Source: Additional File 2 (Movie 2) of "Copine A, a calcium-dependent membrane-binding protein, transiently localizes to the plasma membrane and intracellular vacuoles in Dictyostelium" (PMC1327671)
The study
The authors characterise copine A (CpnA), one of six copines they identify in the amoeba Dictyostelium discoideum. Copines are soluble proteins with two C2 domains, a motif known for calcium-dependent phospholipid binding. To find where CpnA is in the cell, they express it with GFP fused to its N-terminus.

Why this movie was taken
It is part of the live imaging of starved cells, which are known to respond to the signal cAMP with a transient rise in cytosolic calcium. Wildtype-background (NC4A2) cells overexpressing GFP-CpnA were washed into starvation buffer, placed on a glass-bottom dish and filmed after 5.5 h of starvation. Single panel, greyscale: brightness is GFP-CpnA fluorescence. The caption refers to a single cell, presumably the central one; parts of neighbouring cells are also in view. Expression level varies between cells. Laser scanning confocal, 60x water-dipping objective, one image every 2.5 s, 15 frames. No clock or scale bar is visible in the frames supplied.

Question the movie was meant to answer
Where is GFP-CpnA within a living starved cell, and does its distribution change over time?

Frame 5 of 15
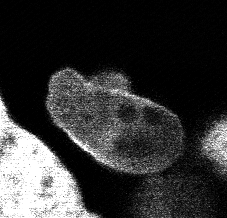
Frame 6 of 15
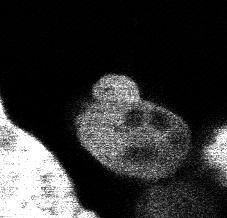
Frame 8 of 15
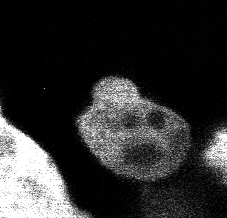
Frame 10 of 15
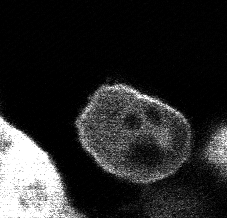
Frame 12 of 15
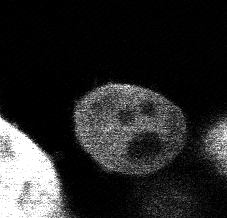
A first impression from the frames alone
CpnA gathers on a central internal compartment and leaves it before it leaves the plasma membrane. Seen: in frame 9 a coarse, streaky patch brightens among the small vacuoles while the surrounding cytosol dims. In frame 10 it has shrunk to a residue beside the large compartment, while the plasma membrane rim is still strong. Inference: two membrane pools with different release times, from different lipid affinity or from calcium that falls first deep in the cell. A calcium signal that begins at an internal store and spreads outward is another possibility. The patch is broader and more irregular than a simple vacuole outline, so it could be a membrane network or a cluster of vesicles.

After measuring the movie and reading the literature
Copine A can leave inner membranes first
In one burst of binding, the protein copine A left a central cluster of inner membranes within one 2.5-second frame while staying on the cell surface, but this order was clear in only one of eight bursts and was reversed in another.

Untested first: this movie has no calcium reporter, no organelle marker and no z-stack, so the cause of the release and the identity of the patch are inference. The one test available, repetition, speaks against a general rule.

Copine A sticks to membranes when calcium is high. In this starved amoeba it does so twice. The second time, in frame 9, GFP-CpnA lights the cell surface and a coarse patch around and below two small vacuoles, while the cytosol dims. One frame later the patch is almost gone and the surface is still bright. Relative to cytosol the patch runs 1.11, 2.74, 1.22, 1.03 in frames 8-11 and the rim 1.13, 1.92, 1.90, 1.27. Drift and scan order do not explain this. A small vertical shift might contribute: total signal falls 13%, the right neighbour dims as much, and the vacuole profiles shrink, although another neighbour's edge stays equally sharp.

How general is it? I found eight events in seven cells where both pools light up. The patch leaves first in three: clearly here, weakly in S1, and in an S4 cell that changes shape. Both leave together in four, one judged only by eye. In one S5 cell the surface fades by frame 38 and an internal spot lasts to frame 43, the reverse. The main cell's first event has a rim and no patch.

The observation therefore holds for this event, and two pools with separate timing is reasonable. One fixed affinity difference does not fit every cell. A calcium signal starting inside is favoured by two S5 cells where the patch leads and opposed by two cells where the rim leads. I cannot say what sets the timing. A separate-episodes claim for another S4 cell failed when measured and is withdrawn.

The patch is probably clustered vacuoles: in S1 it outlines a vacuole, and disrupted and fixed cells show many labelled vacuoles.

The paper already prints this. Fig. 4B is this cell, arrowed at 15 s, with a rim and no patch at 17.5 s. The text reports internal vacuoles, and in other cells a late internal dot, but no release order in the passages read. The nearest later paper times copines at the plasma membrane only, in the sections I read. What remains new is a small detail: the order, and that it varies.

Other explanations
(1) A fixed affinity difference under one cell-wide calcium rise, internal membranes needing more calcium: fits main frames 9-10, S1, and frame 5; against it, S5 upper-left internal spot outlasting the rim by about 5 frames, and S4 lower-right frame 16 patch without rim. It survives only if the lasting spot is a different membrane. About 12%. (2) Calcium begins at an internal store and spreads outward: for it, patch ahead of rim in S5 bottom frame 18 and S5 upper-left frame 32; against it, rim before patch in the S5 upper-right damaged cell (frames 8-10) and in S4 upper-right (rim 1.37 and patch 0.98 in frame 9); unresolved in the main movie. About 8%. (3) The patch left the focal plane, or was tilted or infolded plasma membrane: small vacuoles stay recognisable and the patch wraps them, but signal falls 13% and the holes shrink, so not excluded. About 13%. (4) Scan order, noise, in-plane drift: under 2%. Laser stress as trigger is the authors' own alternative, is compatible with all of these, and was not tested.

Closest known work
PMC1327671 (opened, passages and figures): nearest, same cell and same patch arrowed in Fig. 4B; left as new is only the release order and its variability across events. PMC6048903 (opened, passages): copines differ from one another in on and off times at the plasma membrane after cAMP (CpnA on at about 7-9 s, stays about 15 s); ionophore gives plasma membrane and vesicular organelles; in the parts I read, only plasma-membrane timing is measured. PMC7262877 (opened, only reference-list passages returned; abstract seen): CpnA and contractile vacuole size and exocytosis in mutants. PMC1513554 (abstract only): contractile vacuoles store and release calcium. Perestenko 2010 on human copines' differing calcium-dependent translocation was seen only as a citation in PMC6048903 and could not be found in the search, so it may hold a closer precedent.

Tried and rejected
Rejected: raster order, in-plane drift, noise, repeated frames. Rejected: one fixed release order (3 of 8). Withdrawn from my first version: that one S4 lower-left cell has an internal-only episode (frame 4) and a rim-only one (frame 14). The fixed-box patch/cytosol is 1.16 in frame 4 and 1.29 in frame 14, so the patch does not drop, and automatic segmentation gives rim 1.04 in frame 14, failing to find the rim seen by eye. Weak measures: the internal percentile in S4 upper-right is contaminated by its bright rim; S5 upper-left segmentation was unstable in a check and redone; in S5 bottom the rim never exceeds about 1.15 although visible. S3 internal percentile is flat (1.30-1.47) while rim peaks reach 1.41, but this small noisy cell is a weak negative because I did not show that a patch would be detectable there.

